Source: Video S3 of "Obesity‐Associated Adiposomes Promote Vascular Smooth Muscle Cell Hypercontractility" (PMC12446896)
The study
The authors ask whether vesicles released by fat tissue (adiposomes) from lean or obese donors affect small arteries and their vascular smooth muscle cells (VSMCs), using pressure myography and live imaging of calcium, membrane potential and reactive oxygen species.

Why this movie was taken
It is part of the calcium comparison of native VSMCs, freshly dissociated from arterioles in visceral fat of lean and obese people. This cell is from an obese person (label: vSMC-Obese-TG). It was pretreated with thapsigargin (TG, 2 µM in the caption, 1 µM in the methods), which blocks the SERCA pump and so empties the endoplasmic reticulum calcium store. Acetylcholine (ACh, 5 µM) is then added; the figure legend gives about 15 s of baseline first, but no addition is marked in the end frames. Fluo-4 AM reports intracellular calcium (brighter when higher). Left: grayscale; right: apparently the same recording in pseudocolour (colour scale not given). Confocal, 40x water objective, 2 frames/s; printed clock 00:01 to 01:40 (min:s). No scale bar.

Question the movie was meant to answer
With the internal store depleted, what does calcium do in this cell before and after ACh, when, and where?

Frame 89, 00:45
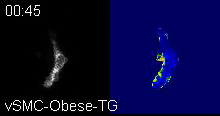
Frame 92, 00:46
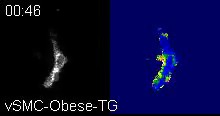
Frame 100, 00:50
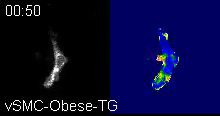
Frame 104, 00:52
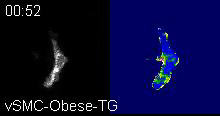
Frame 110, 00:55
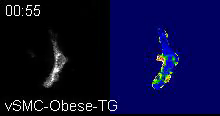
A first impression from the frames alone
Square-pulse calcium transient despite SERCA block: fast rise, flat plateau, abrupt synchronous end. Seen in raw Fluo-4: the cell is quiet to about 41 s, rises between about 42 and 46 s, stays flat near 50% above baseline to 67 s, then loses some 60% of the rise within about 2 s everywhere at once; a slow tail follows (values from the earlier notes). Established: with SERCA blocked, released calcium normally cannot be re-sequestered, so decay tends to be slow and rounded. Inference: the box shape looks more like a conductance switching on and off across the membrane (receptor- or store-operated entry, or a voltage step opening L-type channels and then repolarising) with strong plasma-membrane extrusion, than like draining of a leftover store. A membrane-potential plateau is worth considering because it would explain synchrony at both onset and end. A drifting fragment outside the cell does not dim at the fall, which argues against a gain or illumination step.

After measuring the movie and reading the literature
Cell calcium rises, holds flat, then drops abruptly
In the only such cell filmed (1 of 1), a muscle cell from an obese person's artery with its internal calcium pump blocked, calcium rose across the cell, stayed flat for about 23 seconds and then lost about 60% of the rise in roughly half a second; the cause is untested, and the surrounding fluid may have changed at the same moment.

No test of cause exists for this cell: no calcium-free bath, blocker, voltage record or log of solution changes. What follows on mechanism is inference from 1 of 1 native thapsigargin-treated cell.

Seen: the cell stays near baseline for 41 s, brightens everywhere by about half, holds that level for about 23 s and loses some 60% of the rise at about 67 s; a slow tail follows. The first reader's description is right, with three corrections.

First, the movie is smoothed over about four frames: difference noise is most negative at lag 4 in 5 of 5 movies tested. The fall is nearly a pure four-frame ramp, so the underlying drop has a time constant of about 0.5 s or less. Second, the tip and lower arm begin about 1-2 s before the upper arm, then all regions jump together; upper-arm drift makes that order less sure. Third, the fall stops above baseline.

Is it calcium? Detector gain and display scaling are excluded: pixel variance against mean follows one curve throughout, whereas a synthetic gain step shows clearly. The cell barely moves and its texture recovers. A lamp step is not excluded: the ratios are spatially uniform, though the early local onset argues against it. The first reader's control, the drifting fragment, swings nearly twofold in brightness and proves nothing. Its speed, however, doubles at frame 133, about a second from the fall. Fluid may have changed just as calcium fell, and that cannot be told from channels closing.

The best reading is calcium entry balanced by extrusion, then abrupt loss of entry (about 0.5). It agrees with the authors' view that the response survives store depletion, and with cultured cells' failure to respond without external calcium. Against it, the fall looks fast for surface pumps alone, and fast onsets also occur without thapsigargin in S1 and S2. Voltage is untested; residual store release is not excluded.

Of five other movies, only S9, a cultured thapsigargin-treated cell, has a flat top and partial fall, over about 6 s. None has a half-second fall: S2 stays up, S1 and S8 decline slowly, and S5 shows a brief peak then a plateau.

The paper pictures this cell in Fig. 4D but does not describe the shape. Its Fig. 4G trace returns to baseline within about 10 s and has a second bump, unlike the movie's ROIs. Influx plateaus after thapsigargin are known, as in PMC3396842. What is left as new is one sharp ending of unknown cause.

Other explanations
1. Bath or solution disturbance at about 66 s (pipetting, wash, flow) that lowers calcium or shifts focus: 0.3. For: debris speed doubles within about 1 s of the fall and its brightness swings then. Against: cell shift under 0.15 px, texture recovers; debris may simply have entered faster fluid (1 particle). It does not explain the onset.
2. Illumination step: 0.1. For: block ratio SD 0.074 at the rise and 0.043 at the fall, no more than null epochs at 0.093 and 0.065; fall within about a frame. Against: early local onset; needs two opposite unequal steps, then a slow tail.
3. Detector gain or display rescaling: under 0.02, rejected.
4. Residual store release with incomplete TG block: 0.08. For: no caffeine test; dose given as 1 or 2 uM. Against: flat 23 s top. Not excluded.
5. Removed frames at about 66 s: counted within rival 1. A cut should leave debris at its old speed afterwards; the faster speed persists.
A voltage plateau is a sub-case of the best explanation; untested.

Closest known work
Nearest opened: PMC3396842 (passages): TG-treated pancreatic acinar cells; readmitted calcium gives a stable plateau, and removing external calcium lets extrusion lower it. Same logic; differs in cell type and in an experimenter-imposed switch. Left as new: only the unprompted, half-second end in one native human VSMC, cause unknown.
PMC12446896 (opened, source): same cell, same TG-resistance claim; waveform not described.
PMC7695684 (opened, passages): A7r5 cells; high-K transients blocked by nifedipine, declining slowly; voltage-gated entry but no abrupt end.
PMC6169741 (opened, passages): L-type action-potential calcium spikes in rat mesenteric arteries under TEA/BayK; no TG or ACh plateau.
PMC3084699 (opened, passages): uterine model with plateau action potentials and PMCA/exchanger decay.
Not opened, listings only: PMC5872157, PMC3323825, PMC3723852 (store-operated entry); PMC2638024 (retinal arteriole oscillations inhibited by CPA).

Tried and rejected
Gain/display step: rejected by variance-mean test, with a synthetic x1.46 gain as positive control. Duplicate frames: none. Cell displacement: none of note. Raster-order test at the fall: no row order, uninformative. Background as gain control: clipped near 0.4, uninformative. Fragment as gain control: too variable. S1 looked like a common step in separate pieces, which would suggest an instrument step, but block ratios differ (5th-95th percentile 1.05-1.47; bleb about 1.35, main cell about 1.15); this does not settle the matter for S1. Speckle-dwell estimate of the kernel was not clean. S5's last-frame drop not pursued, and S5 smoothing not tested. Searches for a smooth-muscle extrusion time constant under SERCA block found no matched value.

